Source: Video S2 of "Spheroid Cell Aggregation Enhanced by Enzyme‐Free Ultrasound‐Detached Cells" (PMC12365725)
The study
The authors detach cultured cells from dishes either with the enzyme trypsin or with ultrasonic vibration and no enzyme, let them form spheroids (balls of cells), and compare the two detachment methods.

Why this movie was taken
It is part of a test of how spheroids behave once placed on a substrate. C2C12 mouse myoblasts were stained with a live-cell tracking dye (orange fluorescence, shown here in red; it marks the labelled cells), detached with ultrasound, as the label in the frames says, and made into spheroids. The spheroids were seeded on fibrin gel in a glass-bottom dish, in medium with 10% serum at 37°C and 5% CO2. A companion movie shows a spheroid from trypsin-detached cells. Single panel, fluorescence only. Images were taken every hour; the printed clock runs from 0 to 25 hr, while the methods say imaging ran from 1 to 25 h after seeding. The movie has more frames than hourly time points, so some are repeated or blended. No scale bar is seen in the first and last frames.

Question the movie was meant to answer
What do the spheroid and its cells do over about a day on fibrin gel?

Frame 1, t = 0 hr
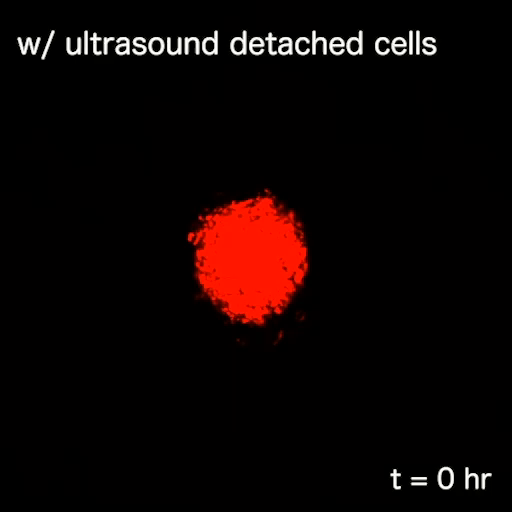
The system is a ball of C2C12 mouse myoblasts, muscle precursor cells, resting on fibrin, the fibrous protein of blood clots. Two kinds of adhesion compete in it. Cadherins join myoblast to myoblast and, with actomyosin tension, keep the ball compact, while integrins grip fibrin and serum proteins bound to it, such as fibronectin, and give cells traction to crawl out. In other spheroids, the aggregate spreads when grip on the substrate outweighs cohesion. Trypsin can clip these surface proteins, whereas ultrasound without enzyme may spare them, although cells can also rebuild them while the spheroid forms. The movie tests whether, and how fast, this spheroid attaches, spreads and releases cells.

At the start the myoblasts are still one cohesive, slightly elongated mass with no outgrowth onto the gel. Its rim is ragged, with small rounded bodies, probably single cells, standing out from the edge, so the surface cells are not smoothed into a tight layer. A few faint bodies lie just outside, either loosely attached cells or labelled debris. The tracking dye saturates the centre, so it says nothing about the order or health of cells inside. The clock's zero may already be about an hour after seeding, so first contacts with fibrin may exist unseen.

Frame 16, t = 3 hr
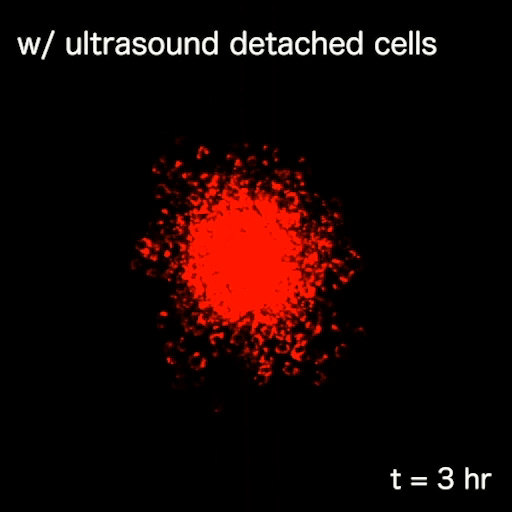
The spheroid has attached and begun to disperse: myoblasts leave its rim in every direction, so grip on fibrin is already beating cohesion at the edge. A few cells stand clear at 1 hr, a loose fringe surrounds the ball at 2 hr, and by 3 hr the cells span nearly twice the original diameter. There is no obvious lag, which fits surface cells that were ready to adhere, with integrins probably intact or rebuilt, although this movie alone cannot credit ultrasound.

The myoblasts leave mostly as separate cells rather than as a continuous sheet, suggesting weak or quickly released cadherin contacts. Many appear as rings, probably cytoplasmic dye around an unstained nucleus, and few look elongated. Passive shedding could contribute, but drift in the medium should favour one side, whereas this spread is nearly radial and progressive. Division is too slow to explain it. Even while it supplies cells, the dense core widens by roughly a tenth instead of shrinking. The ball is probably flattening onto the gel as its lower cells gain grip, though saturation hides its height.

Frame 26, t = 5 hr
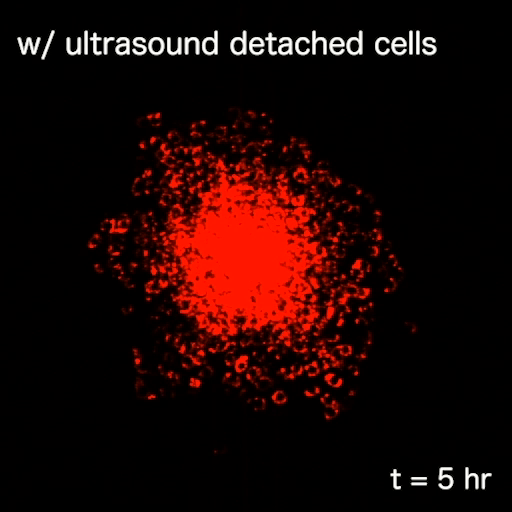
The myoblasts keep crawling outward at a steady pace while the spheroid begins to loosen at its margin. The front advances by similar steps to 4 and then 5 hr, roughly one cell width per hour, and the labelled area is now about a quarter wider. This pace is plausible for crawling myoblasts; C2C12 cells advance into a scratch at about 11 µm per hour (PMC12717140), though this movie has no scale for direct comparison. Passive scattering should slow as it spreads, so the steady, outward advance suggests persistent migration. Crowding and contact inhibition of locomotion probably bias cells toward free fibrin.

The zone behind the front stays populated, so new cells keep following the first leavers. Dark gaps now open through the core's margin, but its solid centre stays about as wide, so the reservoir is loosening from its edge before it visibly thins; saturation still hides the deepest cells. The front is uneven, with a small group leading on one flank, perhaps through transient contacts. Most cells remain ring-like, but thin lamellipodia could hold too little dye to show.

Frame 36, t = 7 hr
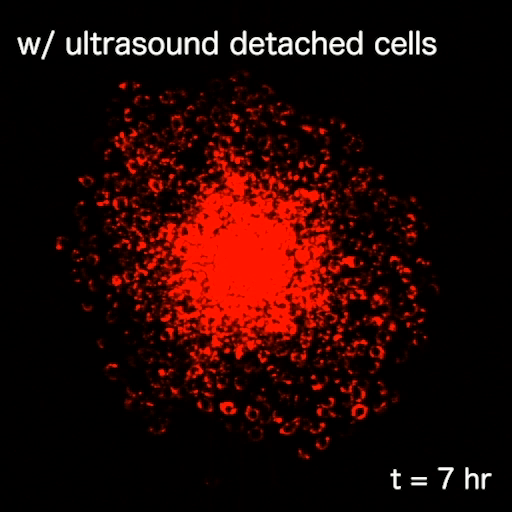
The myoblasts still advance at roughly one cell width per hour in most directions, and the spheroid is loosening around a centre that has only begun to be drawn down. The labelled territory grows by about half in two hours without slowing, as expected of actively crawling cells with free fibrin ahead. Notches in the front on the side of the earlier leading group fill in, making the outline rounder, so any lead was local and temporary.

The outer part of the core resolves into separate bodies with dark seams between them, so its border retreats, while the solid area inside stays about as large as at 5 hr. Myoblasts at that border are probably loosening their contacts and sliding down and outward, flattening the ball. Bleaching or dye dilution could also thin the saturated margin, but outlying cells remain bright, so cell redistribution is more likely. The outer cells remain separate and mostly ring-like, with no clear elongation; thin protrusions may hold too little dye to show.

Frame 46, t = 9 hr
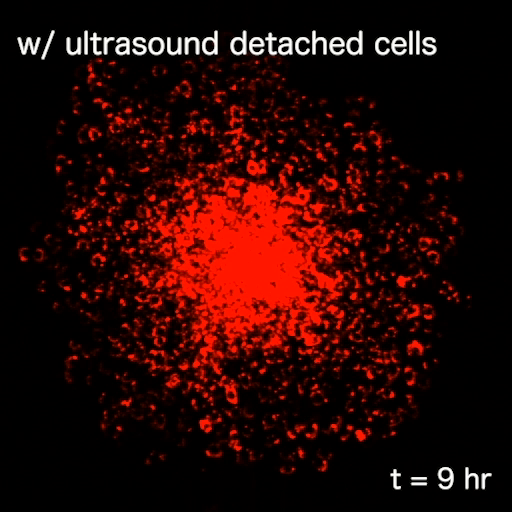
The myoblasts keep dispersing at about one cell width per hour along the flanks, but more slowly on one side, where the front gains roughly half to one cell width per hour. The labelled territory grows by about a quarter to a third; this smaller fractional gain fits a nearly steady front around a larger disc and need not mean the cells are tiring. A notch has opened between two advancing sectors, so the rounder outline at 7 hr was temporary. Local differences in fibrin or in cell supply could explain it.

The spheroid is now being drawn down to feed them. Its solid centre loses nearly a third of its area, about a sixth of its width, while its border turns ragged, small gaps appear inside it, and the surrounding mantle breaks further into separate cells. Core cells are probably losing contacts and settling onto the gel as cells ahead make room, though saturation hides the spheroid's height. Outlying cells remain rings or crescents, without clear elongation or cell-to-cell alignment.

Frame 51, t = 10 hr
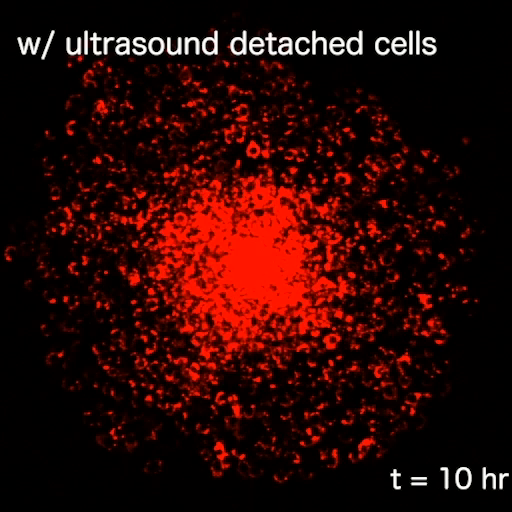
The myoblasts behind the front travel outward about as fast as the leaders, so dispersal is driven throughout the scattered zone and is not just led from the edge. A bright ring-shaped cell just outside the core seems to move outward by about one cell width, matching the step at most of the front, although hourly images make its identity probable rather than certain. This fits each cell crawling for itself, with crowding and contact inhibition probably setting the direction. The cells packed against the core are the exception: they gain clearly less, probably because neighbours hold or block them. The notch between the two advancing sectors partly fills, so that delay was local and brief.

The core keeps coming apart. Its solid centre shrinks modestly, and a lobe that was continuous at 9 hr now resolves into separate rings with dark gaps. Cells there are probably breaking their last cadherin contacts and spreading down onto fibrin as neighbours leave, although thinning of the overlying layer alone could also reveal them. Outlying cells still show no clear elongation or alignment.

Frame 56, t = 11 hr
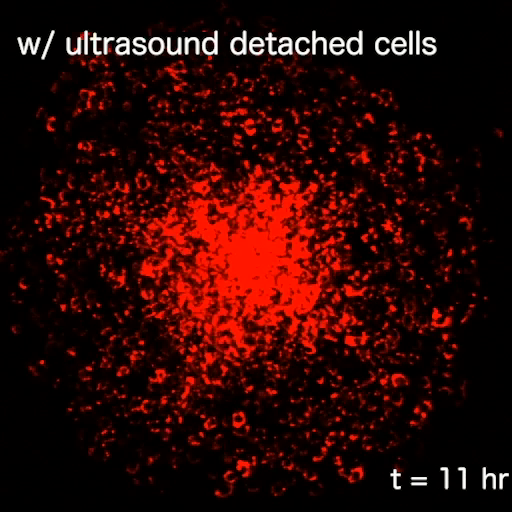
The core is now clearly giving way. Its saturated centre narrows by roughly a quarter in one hour, and the mantle around it splits into irregular clumps separated by dark channels. The innermost myoblasts are probably losing cohesion and spreading onto fibrin as earlier leavers free up space, thinning the pile until gaps show through. Rings near the core look less crisp, so a focus shift or dye dimming may exaggerate the change, but the opening of channels fits cells moving apart.

The front still advances about one cell width per hour, and somewhat more where the remaining notch fills in, again showing that such delays are local. A bright ring outside the core, probably the one noted at 10 hr, moves outward again, supporting crawling throughout the scattered zone. A lone cell ahead of the front gains about two cell widths, so contact with neighbours is not needed for outward crawling. The leaders on one flank now reach the edge of the field, so further spread there will be underestimated.

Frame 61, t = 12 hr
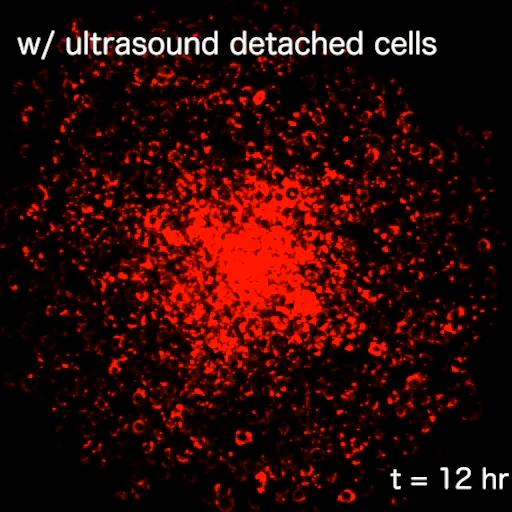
The myoblasts keep dispersing at about one cell width per hour, while the core goes on loosening at a gentler pace. Its saturated centre narrows by only about an eighth and individual rings look crisp again. The mantle keeps breaking up: broad clumps give way to smaller bodies and separate rings, as expected if cells are releasing their neighbours and settling onto fibrin. One dense lobe at the core's edge stays compact as its surroundings loosen, so cohesion probably gives way unevenly.

The bright ring-shaped cell followed since 10 hr can no longer be identified with confidence; if it is the compact bright body now farther out, it has gained about two cell widths. Several cells on a neighbouring flank make smaller outward steps, again supporting crawling throughout the scattered zone. The lone leader makes no clear outward gain, if it is the same cell, while others close in behind it; individual persistence is therefore imperfect. Cells now reach or near the field edge on several sides, increasingly hiding further spread.

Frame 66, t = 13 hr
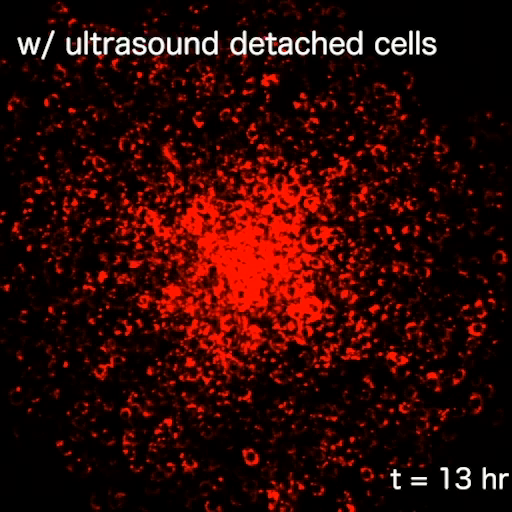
The compact lobe at the core's edge still holds together while the material around it loosens. A dark hole appears within it, ringed by bright label, but its cells remain packed, so cohesion there outlasts that of its surroundings. The shoulder on the opposite side of the core splits into rings, and the saturated centre narrows modestly and gains small gaps. Myoblasts there are probably releasing their neighbours and settling onto fibrin, though thinning of overlying cells could also reveal these rings.

Several bright cells on different flanks, at different distances from the core, each appear to move outward by about one cell width. Such similar steps in diverging directions argue against stage drift and support crawling throughout the scattered zone. Cells bordering the core again gain much less. One slender body, several times longer than wide, lies outside the mantle; it may be a myoblast polarising along its path, or two cells end to end, while most remain rings or crescents. More cells reach the field edge, so total spread is now underestimated.

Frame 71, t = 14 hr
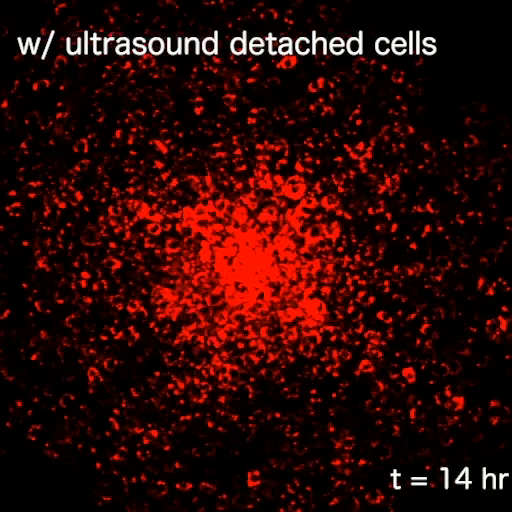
The myoblasts keep feeding outward from a shrinking reservoir. The densely labelled centre loses roughly a quarter of its area, and dark channels now separate it from the clumps that flanked it. On its upper shoulder, one bright ring-shaped cell stands clear of neighbours it was packed against at 13 hr, as expected if cells there are releasing contacts and gaining room on the fibrin.

Cohesion still holds locally. The dense lobe at the core's edge remains a compact cluster and shifts outward by less than half a cell width. Its cells probably keep stronger mutual contacts, or remain stacked, while isolated bright cells farther out on several flanks appear to gain one to two cell widths.

The slender body, if it is the same one, is now shorter, so any polarised shape was brief. Cells lost beyond the field edge still hide the full spread.

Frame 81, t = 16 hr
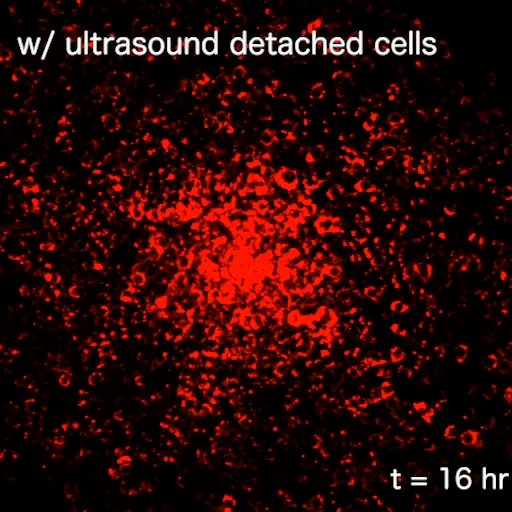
The spheroid's remnant keeps coming apart, and its most cohesive pocket starts to open. The compact lobe at the core's edge is still dense at 15 hr, and by 16 hr it stretches into an arc of ring-like cells around gaps, though its bodies stay joined. Strong local contacts or stacking are probably delaying its breakup. The saturated centre becomes smaller and more perforated, as expected if myoblasts are separating and settling onto fibrin; reduced haze may exaggerate the gaps.

Bright outlying cells on two flanks appear to gain up to about two cell widths in two hours. In contrast, the lobe and the ring-shaped cell on the upper shoulder shift by roughly one or less, and a pair beside the mantle barely moves after 15 hr. Cells just outside the mantle now gain typically about a third of a width per hour, where a full width was usual at 8–10 hr. The slow zone around the core is therefore spreading outward, probably because later leavers are hemmed in by neighbours that obstruct them and weaken their outward bias. Cells now enter a previously empty corner, while most remain rings or crescents without common alignment.

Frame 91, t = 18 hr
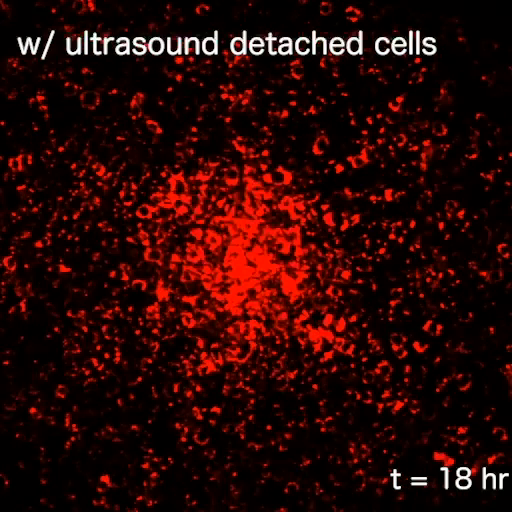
The outer myoblasts keep crawling out while the remnant loosens, so the contrast between free outer cells and hindered inner ones sharpens. Bright outlying cells on one flank appear to gain two to three cell widths in two hours, but the ring-shaped cell on the upper shoulder gains nothing outward and only slides about half to one width sideways, and another just outside the mantle gains about half a width. Crowding, remaining cadherin contacts or still-weak grip on fibrin could hold the inner cells.

Cohesion breaks piecemeal. The pair beside the mantle separates into two rings by 17 hr, and one then moves outward as its neighbour stays. A dense row on the opposite shoulder opens into distinct rings. The former lobe shifts outward by about one width yet still holds a small clump.

The saturated centre breaks into ragged patches and loses roughly a third of its densely labelled area. Thin straight streaks there at 18 hr could be elongating myoblasts, but edge effects in the saturated image could mimic them.

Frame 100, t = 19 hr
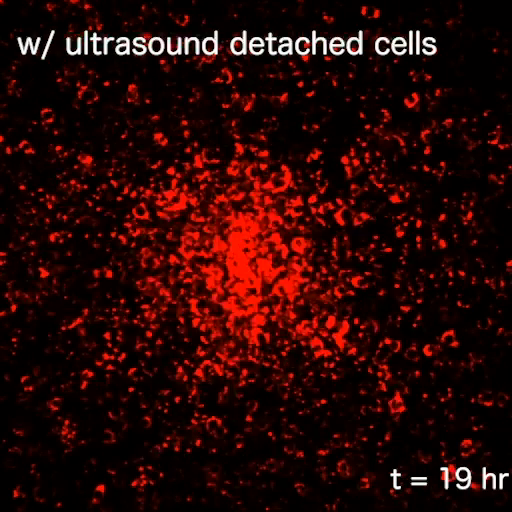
The outer myoblasts keep crawling while the remnant loosens cell by cell, but the slow zone now reaches well beyond the mantle. Crescents and rings on the farthest flanks still gain close to one cell width, whereas cells midway out, which gained about a full width per hour at 11–13 hr, typically gain only about a third. The ring-shaped cell on the upper shoulder and another at the mantle's opposite edge barely move, although the first opens into a broad crescent, perhaps as it changes shape or tilts. Crowding could explain the spread of slowness. So could a change in who is watched, since the fastest early leavers have left the field.

Cohesion yields further in the former lobe: its remaining clump resolves into several bodies with dark gaps, while the group as a whole moves little. Separation there probably comes before travel, as cells release cadherin contacts and then need traction and space. On the core's flank a distinct ring emerges from packed material, and the solid centre narrows into an irregular column, though softer detail in parts of the mantle suggests a focus change.

The straight streaks are gone, so they give no evidence of lasting elongation. One slender body lies beyond the mantle, but most cells remain rings or crescents without shared alignment, giving no sign of myotube formation.

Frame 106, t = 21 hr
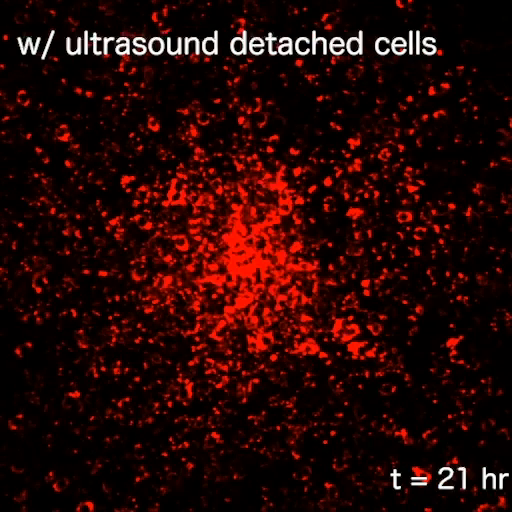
The outer myoblasts still crawl, but most now do so more slowly, while the remnant is drawn out unevenly. Bright cells on three flanks appear to gain about two cell widths in two hours, yet they are the fast minority: cells midway out typically gain only about a third to half a width per hour, well below the pace of 11–13 hr. Persisting crowding, fewer neighbours pushing from behind, or loss of the fastest cells from view could each explain this. Inner cells remain almost fixed: the ring on the core's flank hardly moves, as expected if neighbours still hold or block it. The broad crescent on the upper shoulder shrinks to a small ring and then blurs into its neighbours, so it can no longer be followed.

The former lobe now spreads into separate rings and bodies. Its outermost cell lies about one to two widths farther out, so outward travel has begun after the separation seen at 19 hr. In the core, the solid column becomes a perforated mass with irregular arms, beside a widening, sparsely populated gap on one flank. Cells there are probably leaving faster than the core replaces them. The arms may be chains of cells still linked by cadherins, or saturated neighbours overlapping; they are not evidence of fusion.

One outer cell stalls between 20 and 21 hr as a neighbour probably catches it, perhaps because contact pauses its crawling.

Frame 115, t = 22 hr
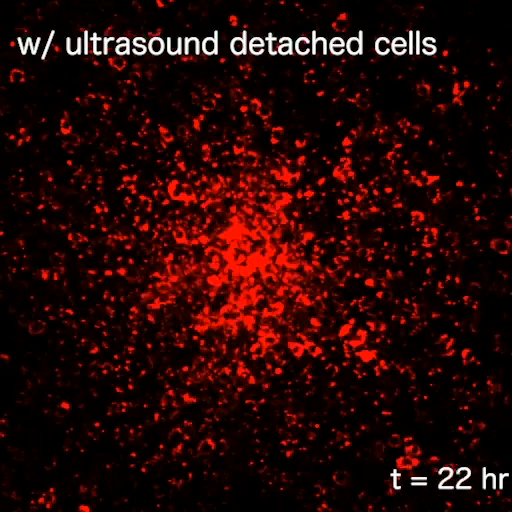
The remnant keeps breaking into separately rearranging groups, while the outer myoblasts still crawl. The perforated core divides into an upper and a lower patch, partly separated by gaps. The oblique arm below it is replaced by a broader, branched band. This turnover within an hour argues against stable chains of cadherin-linked cells, and more likely reflects neighbours slipping past one another and overlapping briefly, though a focus change could exaggerate it.

Inner cells remain hindered but not inert. A cell on the upper shoulder opposite the one followed earlier barely moves, yet reshapes into a clear crescent, probably through actomyosin-driven shape change or tilting without effective traction. In the former lobe, the outermost bright body shifts outward by about one cell width, if it is the same cell, while a clump closer to the core stays put, so dispersal there remains piecemeal. Bright cells on two outer flanks appear to gain about one to one and a half widths, but cells midway out typically gain only about a third, so the slower pace of the late hours continues. The sparse gap beside the core persists without clearly widening, so it may be patchy cell supply rather than steady depletion.

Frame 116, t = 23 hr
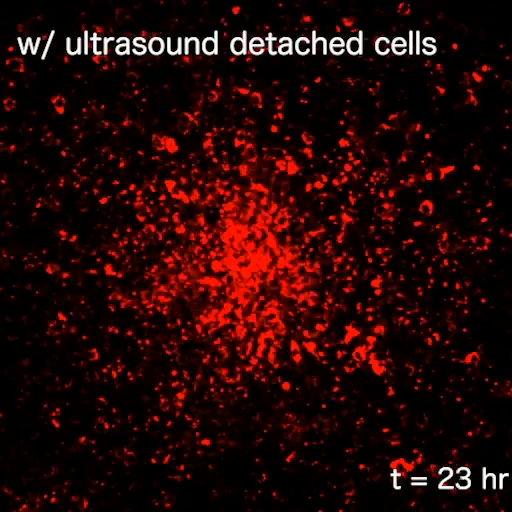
The outer myoblasts keep crawling at uneven speed, while the remnant rearranges more than it shrinks. Bright cells on two outer flanks each appear to gain roughly one width, but most cells gain half a width or less, so migration remains slower than in the first half of the day.

The two core patches merge again into one perforated mass, so the division at 22 hr was transient crowding or overlap, not lasting separation. Below it, the branched band opens into distinct rings, crescents and several slender bodies, many pointing away from the core. Cells there are probably releasing neighbours and polarising outward, though squeezed neighbours or partial rims could look similar. This is local, and without wider alignment it is no sign of fusion.

In the former lobe, the outermost body moves outward by about one width, and the clump closer to the core separates into a few bodies. The shoulder cell that was a crescent at 22 hr loses its shape but hardly travels, so inner cells remain hindered.

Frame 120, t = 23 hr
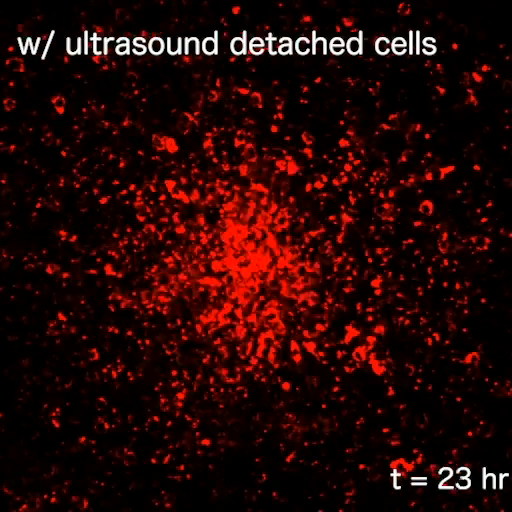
The myoblasts show no change here: the clock stays at 23 hr, and the core's holes, the slender bodies below it, the former lobe and the outlying rings all keep the same shape and place. This is almost certainly the same hourly image repeated, so the stillness does not mean that migration has stopped or that the remnant has stabilised. Even at about half a cell width per hour, the outer cells would have shifted visibly had another hour passed. Whether the slender cells below the core stay polarised and move outward, or round up again as earlier ones did, has to wait for the next time point.

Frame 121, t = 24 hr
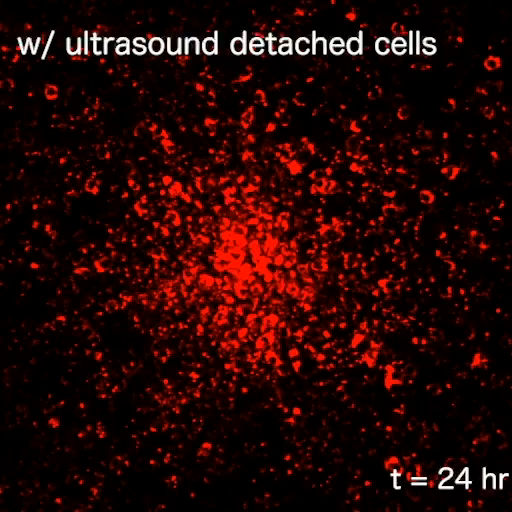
The myoblasts below the core do not stay polarised. Most of the slender, outward-pointing bodies seen at 23 hr give way to rounded bodies, rings and short crescents. The outward polarisation I suggested was therefore brief at best, or came from squeezed neighbours and partial rims, and there is still no sign of alignment or fusion.

The core keeps rearranging without clearly shrinking. A dark seam now splits much of its solid mass into two groups that remain joined near their base. Cells there are probably slipping past one another, although a focus change could sharpen the seam, and earlier splits did not last.

In the former lobe, the outermost body moves outward by about one cell width while the two behind it gain closer to half, so the leading cell pulls away from its followers. Farther out, one ring gains about a width, but another moves mainly sideways and some gain half or less, so crawling continues at uneven speed and with imperfect outward bias.

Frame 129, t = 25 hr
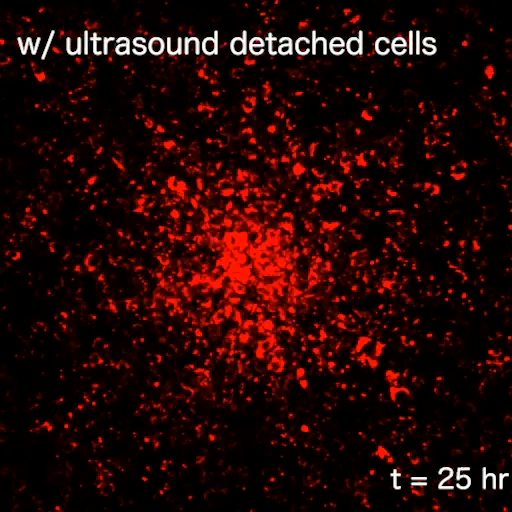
The day ends with the myoblasts still leaving and a small cohesive remnant still in place. Single bodies on several flanks appear to gain roughly one cell width. The ring beyond the upper shoulder, if the same cell, gains slightly more and rounds into a compact body, so the farthest cells can still crawl at nearly their earlier pace. Cells midway out gain typically half a width or less and those around the remnant hardly any, so outward travel has slowed for much of the visible population, probably through crowding and weaker outward bias. In the former lobe, the outermost body opens into a small body and a crescent, while the cells behind advance about half a width.

The core's seam at 24 hr was another passing rearrangement: one group becomes a more solid column while the other loosens into a perforated mesh. Neighbours are probably still slipping past one another, although overlap and focus could contribute.

Over 25 hours, then, the spheroid attaches promptly and disperses mainly by individual crawling, with crowded inner cells lagging. It shows no clear fusion or lasting alignment, as expected in growth-supporting 10% serum. Attributing this behaviour to ultrasound requires the trypsin companion.

